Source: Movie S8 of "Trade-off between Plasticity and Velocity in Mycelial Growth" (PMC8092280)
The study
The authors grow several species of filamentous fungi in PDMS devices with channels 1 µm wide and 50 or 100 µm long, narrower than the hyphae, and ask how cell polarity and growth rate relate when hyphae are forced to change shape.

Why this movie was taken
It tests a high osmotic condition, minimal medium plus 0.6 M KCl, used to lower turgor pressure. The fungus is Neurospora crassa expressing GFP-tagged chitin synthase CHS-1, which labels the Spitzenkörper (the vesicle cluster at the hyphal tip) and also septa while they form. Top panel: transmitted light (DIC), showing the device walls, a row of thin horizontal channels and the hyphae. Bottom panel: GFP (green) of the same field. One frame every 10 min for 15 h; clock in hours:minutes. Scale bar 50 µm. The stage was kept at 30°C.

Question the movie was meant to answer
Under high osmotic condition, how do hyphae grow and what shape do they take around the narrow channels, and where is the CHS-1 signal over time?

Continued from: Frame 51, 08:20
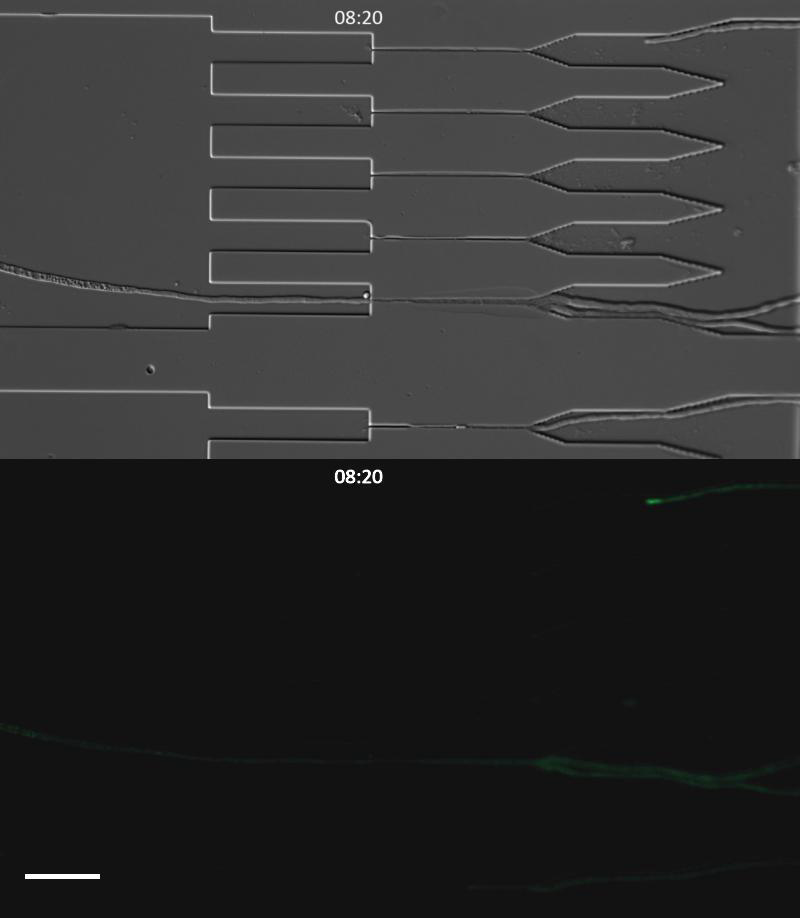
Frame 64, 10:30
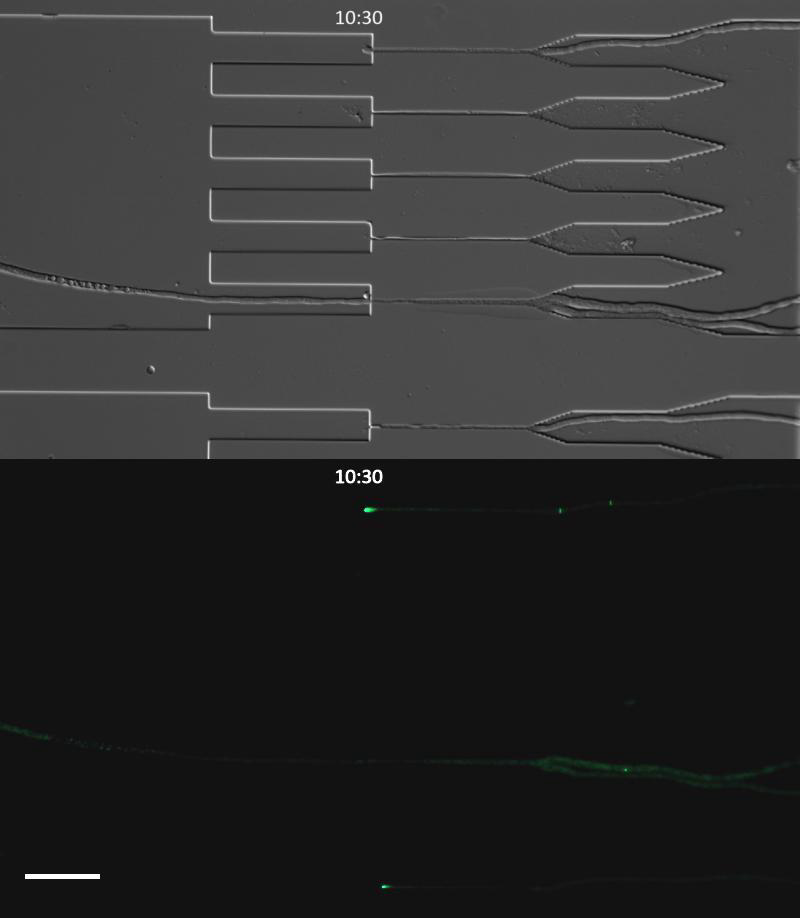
The hypha that was growing in its funnel at 08:20 has crossed its whole channel and is just emerging, with CHS-1 at its apex whenever it is seen. It averaged about 1.5 µm per minute up to 09:50, then about 1.3 µm per minute through the last half of the channel, so squeezing barely slowed it. At the exit the tip rounds up and its CHS-1 patch becomes brighter and broader, probably as the Spitzenkörper expands with the released tip; whether the tube holds its axis is still open. Two sharp CHS-1 bars now cross the tube in the funnel, probably forming septa.

The hypha stalled inside its channel restarted about 08:30 to 08:40, when a small CHS-1 spot returned to its tip, so its arrest was reversible and a permanent blockage is ruled out. It has since gained about 60 µm and is almost at the exit, fastest at the end as apical CHS-1 strengthens. Recovering turgor could drive both, but remains unmeasured.

The oldest tube is now split by physiology. At the site of the earlier septum, 215 µm past the exit, smooth, CHS-1-rich cytoplasm borders the vacuolated, dim stretch behind it.

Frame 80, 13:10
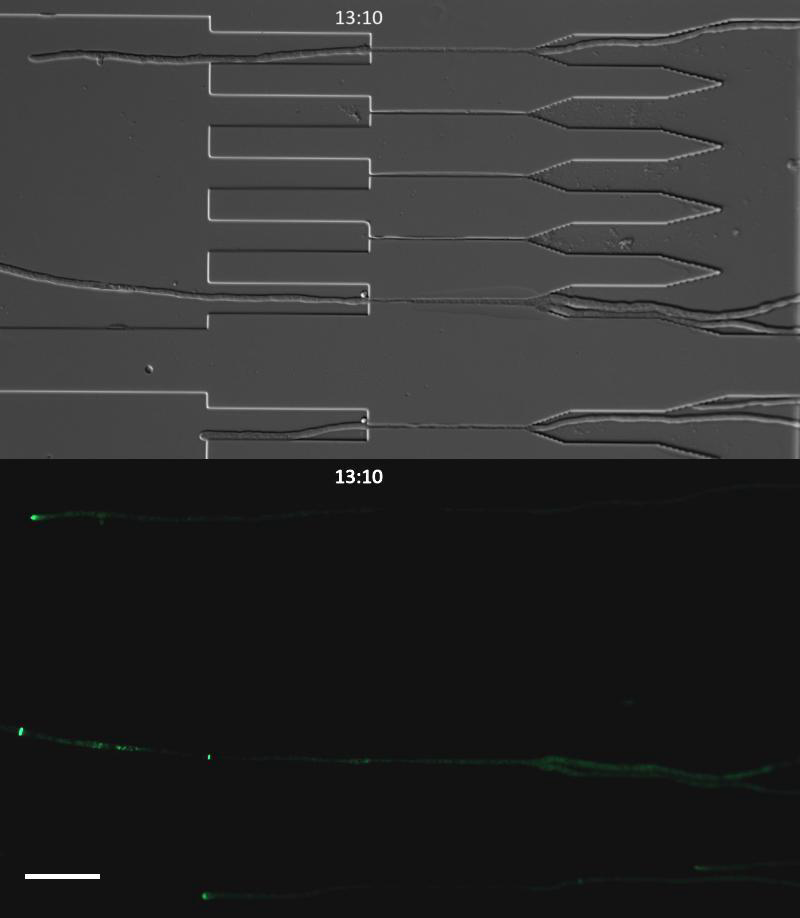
Both hyphae that were in their channels at 10:30 have rebuilt broad, cylindrical tubes beyond the exits, without apical splitting or lasting swelling. The first paused about 20 min at its exit as a small bulb, with bright CHS-1, then narrowed to a single tip and accelerated from about 0.7 to 2 µm per minute by 12:30. Polarity was thus re-formed rather than simply continued.

The other paused along a wall at 11:30 to 11:50, and has been held since 12:10 at the pocket corner, about 110 µm past its exit. CHS-1 stayed bright for the first 20 min of this halt before dimming, so an apical cluster alone does not guarantee extension. Wall contact or low turgor could hold it.

In the oldest tube, a compact CHS-1 patch formed at the old septum site by 11:00, then moved about 45 µm back toward the channel between 11:30 and 12:20 before breaking up. This is probably an intrahyphal hypha growing into the vacuolated compartment, although cytoplasmic flow could carry such a patch. Two new septal bars cross this tube. A lateral stub with CHS-1 appears about 45 µm behind the first hypha's apex.

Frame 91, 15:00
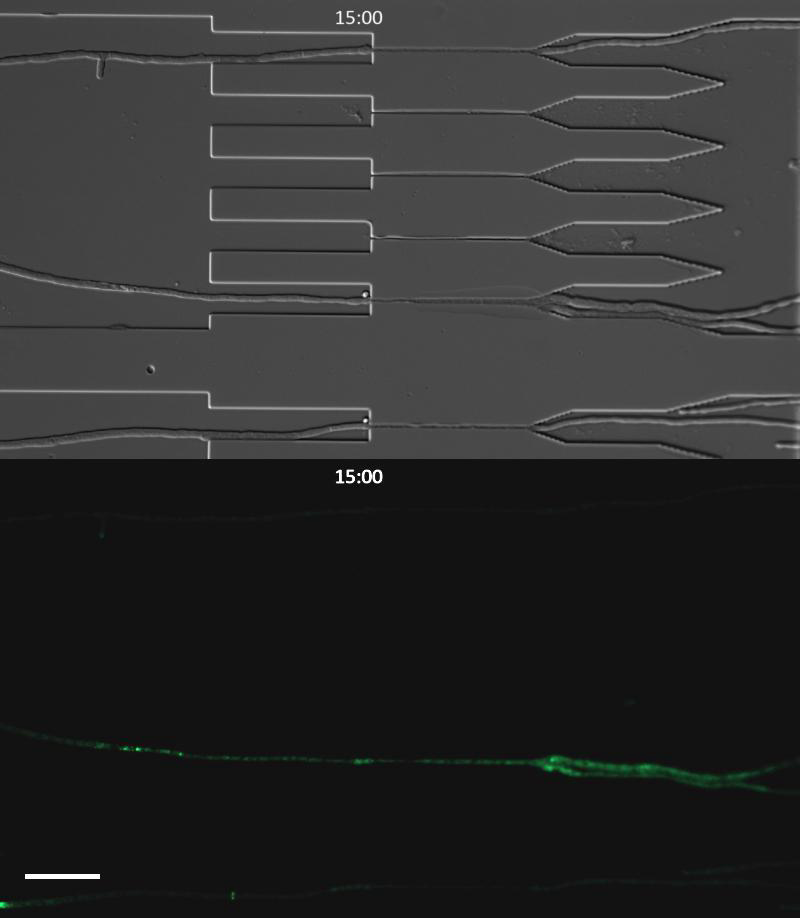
The second hypha has resumed polarised growth, so its long halt was another reversible pause. Leaving a small knob at the pocket corner, it extended about 95 µm by 14:10, reaching 2.4 µm per minute as its apical CHS-1 patch grew. It then stopped for 20 min. The patch stayed large for the first 10 min and shrank by 14:30, and extension restarted from this smaller patch, reaching at least 1.5 µm per minute. The CHS-1 change therefore trailed the stop. Its tube stays cylindrical. Fluctuating turgor or vesicle supply could explain the stop and restart.

The first hypha's apex has left the view. Its lateral branch grew to about 10 µm by 13:40, then stayed that length for over an hour with almost no CHS-1, so a new growth site does not guarantee continued extension. At 15:00 it is about 2 µm longer with faint CHS-1 back at its tip, perhaps a restart.

Earlier bars in the oldest tube have gone and a new CHS-1 bar crosses the second hypha, consistent with continuing, transient septation. The old funnel hyphae brighten diffusely while neighbours do not, perhaps from CHS-1 or GFP accumulating in ageing compartments, or autofluorescence.

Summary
Neurospora hyphae extend at the apex, where the Spitzenkörper delivers membrane and wall enzymes such as CHS-1 and turgor stretches the new wall. One hypha had already crossed a channel at clock 00. It stalled at once, with CHS-1 scattering into puncta, crept from 30 to 01:20, then accelerated as apical CHS-1 brightened, leaving the view by about 02:30. Osmotic adjustment probably explains this lag and recovery. Its funnel neighbour recovered in parallel but halted at the occupied channel mouth. Later arrivals grew from the outset: one tip advanced about 2.5 µm per minute at 05:20–06:00, stalled inside its channel from 06:50, lost apical CHS-1 and restarted about 08:30. Another crossed its channel with little slowing, emerged at 10:30, and paused about 20 min as a small bulb before repolarising. Both rebuilt broad tubes, and both tips had reached or passed the edge of view by 15:00. CHS-1 bars formed and vanished behind the tips, marking septation. The oldest tube vacuolated from 03:30, and a CHS-1-rich front later pushed back into it.

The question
Under 0.6 M KCl, hyphae grow slowly and intermittently, mostly 1–2.5 µm per minute when active. They thin inside the channel, then regain a broad, cylindrical shape as a single tube, without apical splitting or lasting swelling. CHS-1 is focused at growing tips, including at exit (10:30), and returns on restart (08:40); septa carry it briefly. Several halts began with apical CHS-1 still present, which faded only later (06:50, 12:10, 14:10), so loss of CHS-1 often follows arrest. The movie answers shape and CHS-1 position clearly, but only for three exited hyphae, one already out. In the companion GFP-CHS-1 movie without stated KCl, one tip stopped for good inside its channel, and another crossed at about 4 µm per minute, then ballooned at the exit and split into lobes. A commentary reports that lowering turgor partly relieves such tip failure (PMC8262946). The role of turgor is still only partly answered, because it is unmeasured here.

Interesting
1. Tips stall reversibly, in the open and inside a channel, while another tip keeps growing, and CHS-1 outlasts extension by 10 to 40 min. Each tip may sit near its own wall-yielding threshold, with vesicles dispersing only after growth stops. The stalls and lag are clear, the cause uncertain. Test: image every few seconds with a vesicle marker while stepping KCl, and compare HOG-pathway mutants.

2. A lateral branch arising about 45 µm behind an apex (13:10) stopped by 13:40 at about 10 µm with almost no CHS-1, while the main tip left the view. It may lose a competition for vesicles. The arrest lasted over an hour, and a small gain with CHS-1 at 15:00 hints at release; competition is a guess. Test: ablate the main apex and see whether the branch resumes sooner.

3. In the oldest tube, a compact CHS-1 patch formed at an old septum site (11:00) and moved about 45 µm toward the channel by 12:20, into the vacuolated stretch. A new hypha may be growing inside the ageing compartment, recycling its space. The movement is clear; intrahyphal growth is the likelier reading, but flow is possible. Test: stain the wall and membrane to look for a tube within the tube.

